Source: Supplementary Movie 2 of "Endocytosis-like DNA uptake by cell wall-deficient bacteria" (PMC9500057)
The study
The authors work with L-forms of the filamentous actinomycete Kitasatospora viridifaciens, bacterial cells that live and proliferate without a cell wall, and ask how such cells interact with DNA and other large molecules in their surroundings.

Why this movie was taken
To follow live L-forms kept in a fluorescent dextran, a marker that cannot pass through cell membranes by itself. The strain is alpha pKR2, an L-form line producing DivIVA-eGFP (green), a fusion protein with a strong affinity for negatively curved membrane regions. The medium contains 3 kDa Dextran-Texas Red (magenta, 1 mg/ml). Left panel: brightfield. Right panel: the same field, green and magenta combined. Confocal microscope; z-stacks over 6 µm in 1.5 µm steps were taken every 10 min overnight; whether the movie shows one plane or a projection is not stated. The printed clock runs from 0 to 950 min (96 frames). Scale bar 1 µm.

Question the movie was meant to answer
Where are the dextran and DivIVA-eGFP relative to the L-form cell over time, and does the distribution of either, or the shape of the cell, change?

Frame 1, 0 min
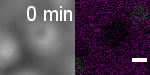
The subject is a wall-less L-form of Kitasatospora viridifaciens, bounded only by its soft plasma membrane. In the walled, filamentous form, DivIVA gathers at hyphal tips and organises polar growth. L-forms need no such tip: in other work they proliferate when excess membrane drives irregular blebbing, budding and vesicle formation. The DivIVA-eGFP fusion here can report where the membrane is strongly concave on its cytoplasmic side. The 3 kDa dextran cannot cross an intact membrane, so it tests the barrier. If dextran later appears inside a cell, a sharply bounded pocket would suggest that membrane had folded inward around medium, whereas dextran filling the whole cytoplasm would suggest a leak or lysis.

At the start, the central cell is excluding the dextran: a dark zone about 1.5–2 µm across lies within the labelled medium, roughly matching the cell in brightfield, so its membrane appears intact. That cell's crescent-like brightfield pattern could reflect an indentation or internal vesicle, but blur makes this uncertain, and no dextran pocket is evident. It shows almost no DivIVA-eGFP and no focus of it. Faint, diffuse DivIVA-eGFP lies instead at two edges of the field, probably in neighbouring cells, perhaps reflecting uneven expression or cells at different depths.

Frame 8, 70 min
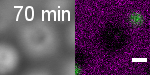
The central L-form is still holding the dextran out over these 70 minutes: its interior stays dark against the labelled medium, at roughly the same size, so its membrane shows no general leak. A few dextran specks lie near its middle at 70 min, but they are too sparse to call a pocket. The earlier crescent now looks more like part of a ring around a darker centre, which recurs through the interval. This weakens the reading of a one-sided indentation; an internal vesicle remains possible, but defocus can also make a round cell look like a ring.

DivIVA-eGFP in the neighbouring cell, diffuse until about 50 min, appears brighter and more compact by 60–70 min, in a patch about 1 µm wide. Local DivIVA accumulation could do this, but the second neighbour and the dextran brighten too, so a focus change probably contributes. The central cell shows only faint DivIVA-eGFP specks and no stable focus, so there is no evidence yet of a strongly curved membrane site there.

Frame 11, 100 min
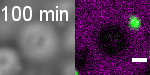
The neighbouring L-form's DivIVA-eGFP is becoming concentrated in one compact body: the diffuse patch brightens sharply by 80 min, tightens to about 0.7–0.8 µm and shifts slightly toward the central cell by 100 min. DivIVA self-assembles, so it could be clustering at a concave membrane site or filling a small vesicle. The second neighbour's signal and the medium brighten in parallel, so refocusing or settling probably contributes.

The central cell still excludes dextran from most of its cytoplasm, but it may already hold a little medium. Taken together, the 80–100 min frames place a patch of dextran, at roughly 45% of the medium against about 20% elsewhere in the cell, on the dark spot just right of its middle in brightfield. Two weak DivIVA-eGFP sites lie about 0.4 µm above the cell's middle, on either side of it. An infolding or small internal vesicle would join these three features; defocus alone would not put dextran on the dark spot. Each is close to noise in any single frame. The dextran-free zone widens to about 2.1 µm, probably because the plane moves toward the cell's equator.

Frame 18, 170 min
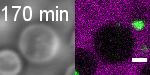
The central L-form remains intact, and its membrane still keeps the dextran out of the cytoplasm. By 140 min it is seen in a plane that shows a smooth, round cell about 2.6–2.7 µm across, as expected when membrane tension rather than a wall sets shape. The dextran-free zone widens to match this outline, but the brightfield diameter barely changes, so refocusing explains most of the apparent enlargement. The dextran patch fades after 110 min and the interior falls to about 15% of the medium, so any captured medium probably lies away from the equator. Patchy interior contrast shifts between time points, perhaps uneven cytoplasm or internal membranes.

DivIVA-eGFP is weak but not random. One site about 0.8 µm below the cell's middle stands out at 130 min and recurs faintly through 170 min, and another on the upper margin is visible at 140, 150 and 170 min. The bright DivIVA body nearby persists and changes outline. Farther out, a hollow DivIVA ring appears by 120 min and has largely gone by 170 min, probably a small cell or vesicle with membrane-bound DivIVA drifting through.

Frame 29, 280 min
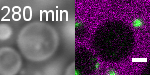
The central L-form holds a steady state: its membrane stays sealed and its size barely changes. It remains a smooth circle of about 2.7 µm, with no bud, fold or constriction in this plane, and its interior stays at about 15% of the medium's dextran throughout. It is therefore neither leaking nor visibly adding membrane at a rate this movie can resolve.

The weak DivIVA-eGFP at its upper margin is gone by 190 min and does not return by 280 min, so it was probably noise or a passing object. The lower site leaves a trace about twice the surrounding level when frames are taken together, so some DivIVA probably stays there, mostly out of this plane. Inside, a faint strand near the middle recurs from 190 to 220 min, and a small spot stands out at 260–280 min. These could be internal membrane or dense cytoplasm; neither is marked by dextran or concentrated DivIVA.

Outside, the neighbouring DivIVA body dims around 190–210 min and is compact and bright again by 280 min. Other DivIVA foci and short streaks come and go, including two beyond the cell's lower margin at 280 min, probably small cells or vesicles drifting past.

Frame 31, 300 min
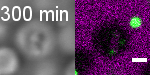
The central L-form contains medium in an elongated pocket or fold away from its equator. At 300 min dextran reappears just right of the cell's middle at about half the level of the medium, while the cytoplasm to its left stays near 15%, so neither a general leak nor a uniform out-of-focus haze explains it. In brightfield two dark, touching bodies lie on the same dextran-bearing strip. Three DivIVA-eGFP foci surround it. DivIVA favours membrane that is concave toward the cytoplasm; the wall of an inward pocket is convex on that side, so its mouth or the junctions between membranes are more likely sites.

The blurred outline and the dextran-free zone, down from about 2.6 to 2.5 µm, point to a shifted focal plane, not shrinkage. A trace of DivIVA already marks the lowest focus at 290 min, when the outline was sharper. The structure was therefore probably present before and has come into view, so its sudden appearance does not date its formation. The neighbouring DivIVA body now appears rounder and brighter, consistent with the same refocusing.

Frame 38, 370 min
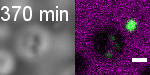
The central L-form keeps a lasting internal structure that holds medium. From 310 to 370 min dextran forms a band about 0.5 µm wide running down the cell just right of its middle, at 50–60% of the medium's level, with dextran-poor cytoplasm on both sides. Two dark, touching bodies in brightfield lie along it. The band ends in darker cytoplasm at the top but runs into the medium at the lower margin. This fits an inward fold or tube still open below, though out-of-focus medium at the cell's curved edge could also bridge that gap.

Three DivIVA-eGFP foci keep the same triangular arrangement, the brightest beside the band's lower end. The mouth of a fold would be concave toward the cytoplasm and so a plausible place for DivIVA; whether DivIVA helps shape the fold or only settles there is not shown. Foci, dark bodies and cell shift together by about 0.3 µm, as does the bright neighbouring body, so this is shared drift. Seventy minutes of persistence argues against noise or passing vesicles, and neither signal clearly builds up.

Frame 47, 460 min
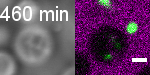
The central L-form keeps its medium-filled fold while DivIVA-eGFP accumulates at one of its sites. The lowest focus, about 0.4 µm inside the cell margin, becomes roughly one and a half times brighter between 370 and about 400 min and stays so to 460 min, although the cell's apparent width changes little. DivIVA self-assembly could enlarge a cluster this way. The other two foci hold their places by the upper dark body, with no such rise, so the triangular arrangement is preserved.

Dextran still forms a band through both dark bodies, at about half the medium's level, and still meets the medium beside the lowest focus. Near the cell's middle the band fades from about 60% to about 36% of the medium as the dextran-free zone widens from about 2.4 to 2.5 µm. The plane is probably moving toward the equator and leaving the fold, rather than the fold emptying. The dark bodies persist, the lower one fading by 460 min. The cell shows no general leak, bud or division.

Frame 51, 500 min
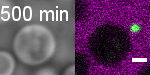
The central L-form remains sealed and round, and its DivIVA-eGFP foci now appear to lie away from its equator. They are still distinct at 470 min, dim at 480 min, and are faint by 490–500 min. Over the same frames the outline sharpens and the dextran-free zone widens from about 2.6 to 2.75 µm, matching its diameter before 290 min, so the plane is probably returning to the equator rather than the cell growing. The neighbouring DivIVA body also shrinks and dims. DivIVA dispersal or bleaching could contribute, but refocusing explains all these changes together.

The internal dextran band fades with the foci, to about 30% of the medium at the dark bodies by 470–480 min and to about 20% in the middle by 490–500 min, so the fold does not reach this plane strongly. At 480 min brightfield shows the two dark bodies as separate rounded areas, the lower one larger. The traces left at the lower and right-hand sites are stronger than in the same plane before 290 min, which would fit a structure that now extends nearer the equator, though a small difference in focus could do the same.

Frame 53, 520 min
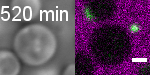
The central L-form stays sealed and round while its neighbours move around it. It is still about 2.7 µm across, its interior is free of dextran, and its DivIVA-eGFP is down to near-background traces at the old lower and right-hand sites. A small bright patch near its middle in brightfield, clearer at 510–520 min, carries neither label, so it is probably dense cytoplasm or internal membrane rather than captured medium.

By 520 min another L-form, absent at 510 min, lies just above it. Appearing within ten minutes, it almost certainly drifted or settled in rather than budding off. It too excludes dextran, and DivIVA-eGFP forms an arc about 1 µm long on one side of its margin. This suggests that DivIVA can occupy a restricted membrane domain in an intact L-form, though a small adjoining vesicle could look similar.

The lower-left neighbour shifts about 0.3 µm to near contact, without visibly denting the central cell.

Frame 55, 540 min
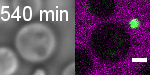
The central L-form's internal DivIVA-eGFP sites are becoming visible again, which supports the idea that they persisted outside the equatorial plane. Weak signal strengthens slightly at the lower and right-hand sites by 540 min, though it is still close to noise. Two separate dark bodies stand out again on the cell's right side in brightfield, the lower one beside the lower focus. The outline narrows slightly and the neighbouring DivIVA body sharpens and brightens, so refocusing is likelier than new DivIVA assembly or shrinkage. Dextran at the dark bodies is barely above the cytoplasm here, but bodies at these sites carried it when the plane last lay farther from the equator, so the plane probably only grazes a medium-filled structure. The membrane shows no general leak.

The upper neighbour loses its DivIVA arc by 530 min, leaving only traces. This weakens my suggestion of a membrane domain and favours an adjoining vesicle or a plane change. A small, DivIVA-rich body near the lower-right neighbour at 530 min is gone by 540 min, consistent with drift.

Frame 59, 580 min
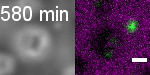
The central L-form is remodelling its internal compartment: two dark bodies become one. They are separate at 540 min and closer together at 550 min, and by 560–570 min brightfield shows a single elongated oval, about 1.4 by 0.6 µm, right of the cell's middle. Fusion or opening of a channel between two parts of one fold could do this. The plane also moves away from the equator between 550 and 560 min, but at a similar cell width before 470 min the bodies were still distinct, so defocus alone is a poor explanation.

At 560–570 min the oval carries dextran at about half the medium's level, with darker cytoplasm on either side, and still meets the medium at the lower margin. The DivIVA-eGFP sites have outlasted their disappearance from view: the lower and right-hand foci strengthen at 550 min, and the triangle returns by 560–570 min, with the lower focus beside that opening or apparent opening. By 580 min dextran signal covers much of the cell's right side, but a strongly blurred outline and a dimmer, wider neighbouring DivIVA body mean out-of-focus medium contributes. General leakage is not evident.

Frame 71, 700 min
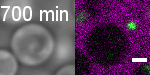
The central L-form rounds its elongated pocket into a compartment ringed by cytoplasm. The dark oval shortens through 590–620 min and is a round body about 1.0–1.1 µm across by 630–640 min. Dextran in the gap between it and the lower margin falls from about 60% of the medium at 560–570 min to 40% at 590–600 min and 31% at 630–640 min. The first part of this fall occurs with the cell's apparent width unchanged at about 2.4 µm, so it is not simply refocusing. By 630–640 min darker cytoplasm surrounds the dextran on every side in this plane. This fits a fold narrowing its opening or pinching off as a vesicle; a neck out of plane could remain.

DivIVA-eGFP holds two sites on the upper right of the compartment and one just below, where the band of dextran used to meet the medium. A neck or a junction between membranes would give DivIVA concave membrane there, but the rest of the rim is not marked.

By 700 min the foci are faint and the cell measures about 2.8 µm as the plane moves toward the equator. Dextran at the compartment is then about a third of the medium, more than the fifth seen in a similar plane around 500 min, so the compartment may have grown toward the equator. A DivIVA-rich body reaches the lower-right edge by 600 min.

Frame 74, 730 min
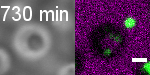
The central L-form's vesicle and its DivIVA-eGFP sites have survived another spell mostly out of view. The foci are barely visible at 710 min, emerge at the right-hand and lower sites by 720 min, and are clear at 730 min, the upper pair now running together. Between them dextran rises to roughly 70% of the medium at 730 min, inside a dark, round brightfield body about 1.0–1.1 µm wide. Dextran-poor cytoplasm surrounds it, broad on the left and above, thin on the right. A medium-filled vesicle or deep fold is the best reading. DivIVA marks only two sectors of its rim, more in keeping with a neck, contacts or self-assembled clusters than with affinity for the whole surface, which is convex toward the cytoplasm.

The outline narrows to about 2.5 µm and blurs, and neighbours also become ring-like, so refocusing explains the return better than new assembly, and out-of-focus dextran may contribute. General leakage is not evident.

At 710 min, the bright DivIVA body borders a dextran-excluding L-form that has left the plane by 720 min. It may belong to that cell's margin rather than being a free vesicle.

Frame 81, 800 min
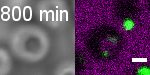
The central L-form is maintaining its internal DivIVA-eGFP sites around a persistent, dextran-filled compartment, now without a break for 70 minutes. The compartment is round and steady at about 1.0 µm, and its dextran is about 80% of the medium's level. The lower focus stays put relative to the cell, while the upper two blur into a short band. Cell, foci and the bright neighbouring DivIVA body all drift by about 0.2 µm, as expected if the sites are anchored inside the cell. Their dimming at 780–790 min and recovery by 800 min is flicker or refocusing, not disassembly.

A rim of darker cytoplasm separates the compartment from the medium on every side when frames are taken together. It falls to about 20% of the medium on the left and above, but only to about 40–50% on the thin right and lower sides, where blur from both neighbouring fluids would fill it in. Enclosed medium therefore fits better than a wide opening; a narrow neck cannot be excluded.

By 800 min the upper neighbour is back in view. It looks ring-like but is dark to dextran, so the ring appearance alone does not reveal a pocket. The bright DivIVA body again borders it, strengthening the idea that it belongs to that cell's margin or an attached vesicle.

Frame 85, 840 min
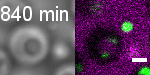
The central L-form most likely holds a vesicle of medium, and its boundary is now easier to see. By 830–840 min brightfield shows a smooth, round body about 1.1 µm across inside a sharper outline of about 2.5–2.6 µm, so defocus alone is an unlikely cause. The same DivIVA-eGFP foci flank it above and below rather than lining it, as if marking contacts or a neck between membranes. Dextran between them stays at about 80% of the medium, and the dextran-poor rim around it is clearer, now including the right side where it falls to about 37%. A wide opening in this plane is therefore unlikely; a narrow neck out of plane remains possible.

A small body beside the cell at 820 min excludes dextran and is gone by 830 min. At 840 min one at nearly the same place is brighter than the medium, so it probably binds or concentrates dextran; whether it is the same object is unclear.

The bright DivIVA body stays after the upper neighbour leaves view, so my claim that it belongs to that cell's margin now looks doubtful; a separate small cell or vesicle is likelier.

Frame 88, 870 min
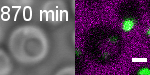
The central L-form is keeping a discrete internal vesicle, and its membrane architecture is now the clearest so far. From 850 to 870 min, brightfield shows a smooth, round compartment 1.2–1.27 µm across inside a cell of about 2.5–2.6 µm. The two DivIVA-eGFP sites sit on nearly opposite parts of its rim. DivIVA prefers membrane that is concave toward the cytoplasm, and a free vesicle is convex on that side, so these patches probably mark contacts or a neck between membranes, or DivIVA that has assembled on itself. Dextran lies between them at about 80% of the medium, with a darker band all around it, including on the right, which favours enclosed medium over an open fold. The vesicle's slight widening could simply be sharper focus, and the foci dim by 870 min without moving. A faint curved contour on its left, without dextran, may be another internal membrane.

The upper neighbour returns by 870 min, excluding dextran, and weak DivIVA extends from the bright body along their border. This repeated contact revives the idea of an attached vesicle or membrane domain, which I discounted too readily at 840 min.

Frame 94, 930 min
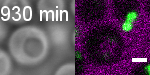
The central L-form is keeping its internal vesicle intact, and the vesicle is probably enlarging slowly. The smooth, round compartment stays right of the cell's middle and widens from about 1.27 to 1.33 µm while the cell's outline holds at about 2.5–2.6 µm. At the same outline at 650–680 min it measured about 1.1 µm. Membrane addition or fluid uptake could do this; a focus change too small to alter the outline remains possible. In Listeria L-forms, internal vesicles thought to hold extracellular fluid also start small and grow (PMC5123018). Dextran inside stays at about 80% of the medium, with a darker cytoplasmic rim all the way around, so enclosed medium is still the best reading and general leakage is not evident.

The two DivIVA-eGFP sites stay on the rim, sharp at 880 min and weaker but still present by 930 min. Because the vesicle remains clear, bleaching or gradual DivIVA loss may contribute alongside refocusing.

Outside, the bright DivIVA body gains a second, joined lobe between 920 and 930 min. The original stays about 0.7 µm across and does not move, so a DivIVA-rich vesicle or membrane domain arriving with the returning upper neighbour is likelier than splitting. The body also persists unchanged when that neighbour leaves view, so it is probably not part of that cell's margin.

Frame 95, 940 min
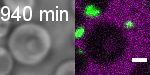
The central L-form remains sealed and round, and its internal vesicle has most likely slipped partly out of the focal plane rather than emptied or fused with the outer membrane. Within ten minutes its smooth outline fades to a curved trace around a lighter patch, and its dextran drops to about half the medium's level, still well above the 15–25% in the cytoplasm around it. The cell widens only to about 2.7–2.8 µm, and the neighbouring DivIVA body shrinks and dims, the same combination seen when the plane moved toward the equator at 700 min. More dextran is left in view than then, as expected if the vesicle now reaches nearer the equator. Vesicle collapse or release of its contents is possible, but no opening is visible. DivIVA-eGFP on the rim is faint.

Two bright DivIVA-rich bodies, about 1 and 0.65 µm across, appear above and to the left beside other L-forms; such abrupt arrival fits drift or settling, not new assembly. The second lobe on the bright body has gone along with the upper neighbour, supporting its association with that cell rather than splitting.

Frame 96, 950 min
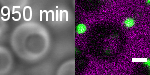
The central L-form still has its internal vesicle at the end of the movie, so the fading at 940 min was a change of plane, not collapse, emptying or fusion with the outer membrane. The smooth, round compartment is back at the same off-centre site, about 1.35 µm across in a cell of about 2.55 µm. Dextran again fills it to about 80% of the medium, inside a darker cytoplasmic rim that falls to 20–35% on every side. This best fits enclosed medium. Weak DivIVA-eGFP marks its upper and lower rim, about as strong as at 920–930 min, so the earlier decline has not been reversed and bleaching or DivIVA loss stays possible.

Since 840 min the vesicle has widened from about 1.1 to 1.35 µm while the cell's outline has hardly changed, so slow enlargement is likely though focus may contribute. A narrow opening out of plane cannot be excluded. The cell shows no division or general leak.

Outside, the neighbouring DivIVA body regains its size with the refocus. Of the two newcomers, the larger has gone while the smaller remains, rounder and slightly displaced, consistent with drift.

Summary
The L-form's soft, wall-less membrane rounds it into a sphere and keeps dextran out of its cytoplasm, so dextran inside marks a leak or membrane wrapped around medium. The cytoplasm stays near 15–25% of the medium's level in sharp planes, so there is no general leak. A small dextran patch lies on a dark spot near the cell's middle at 80–100 min, beside weak DivIVA-eGFP. From 120 to 290 min the plane is near the equator and only a faint lower DivIVA site recurs. From 300 to 460 min a dextran band about 0.5 µm wide runs along two dark bodies and meets the medium at the lower margin, beside the brightest of three DivIVA foci. Between 550 and 570 min the two bodies become one oval. By 630–640 min it is a round compartment about 1.0–1.1 µm across, and its lower link to the medium has faded. From 730 min it holds dextran at about 70–85% of the medium in planes that cross it well, and it reaches about 1.35 µm by 950 min. The cell stays about 2.6–2.8 µm across in sharp planes, without division.

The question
Yes, with limits. Dextran lies mainly outside at first. Later it also lies in an internal compartment that changes from an elongated band, apparently open at one side, to a round vesicle with darker cytoplasm all around it. DivIVA-eGFP changes from almost no signal to two or three stable sites at the edge of that compartment, one of them where the band met the medium. The cell remains round; its internal architecture changes. This fits medium captured by membrane infolding that narrows its opening or pinches off. In Listeria L-forms, membrane invaginations are likewise thought to form internal vesicles of extracellular fluid, which grow (PMC5123018). The start of the infolding was not seen, focus drift prevents dating it, and the movie does not show whether the vesicle is fully sealed or whether DivIVA helps form it.

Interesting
The loss of the lower dextran link, from about 60% to 40% of the medium between 560–570 and 590–600 min, occurs at the same apparent cell width, so refocusing alone is a poor cause. I am fairly confident of the change and less so that it is closure. Dextran recovery after bleaching inside the vesicle would test whether it is open to the medium.

The compartment probably grows. In equator-like planes its dextran rises from about 15% of the medium (160–280 min) to 20% (490–520 min), 33% (690–710 min) and about 50% (940 min), and its diameter rises at a matched cell outline. Confidence is moderate, because the outline is insensitive to small focus shifts near the equator. Faster three-dimensional imaging with a membrane dye would test it.

DivIVA-eGFP occupies two or three patches rather than the whole rim. A vesicle's wall is convex toward the cytoplasm, so DivIVA's preference for concave membrane would favour a neck or a junction with other membrane; self-assembled clusters are the alternative, and DivIVA fusions form one or a few foci in other K. viridifaciens L-forms (PMC12585849). Correlative electron microscopy could locate necks; deleting DivIVA would test whether compartments need it.

A bright DivIVA-rich body, about 0.7–0.8 µm across in many frames, stays beside the cell for most of the movie, and others come and go. They could be small L-forms or shed vesicles enriched in DivIVA. Confidence in their persistence is high, in their identity low. DNA and membrane staining, with tracking, would distinguish viable cells from vesicles.

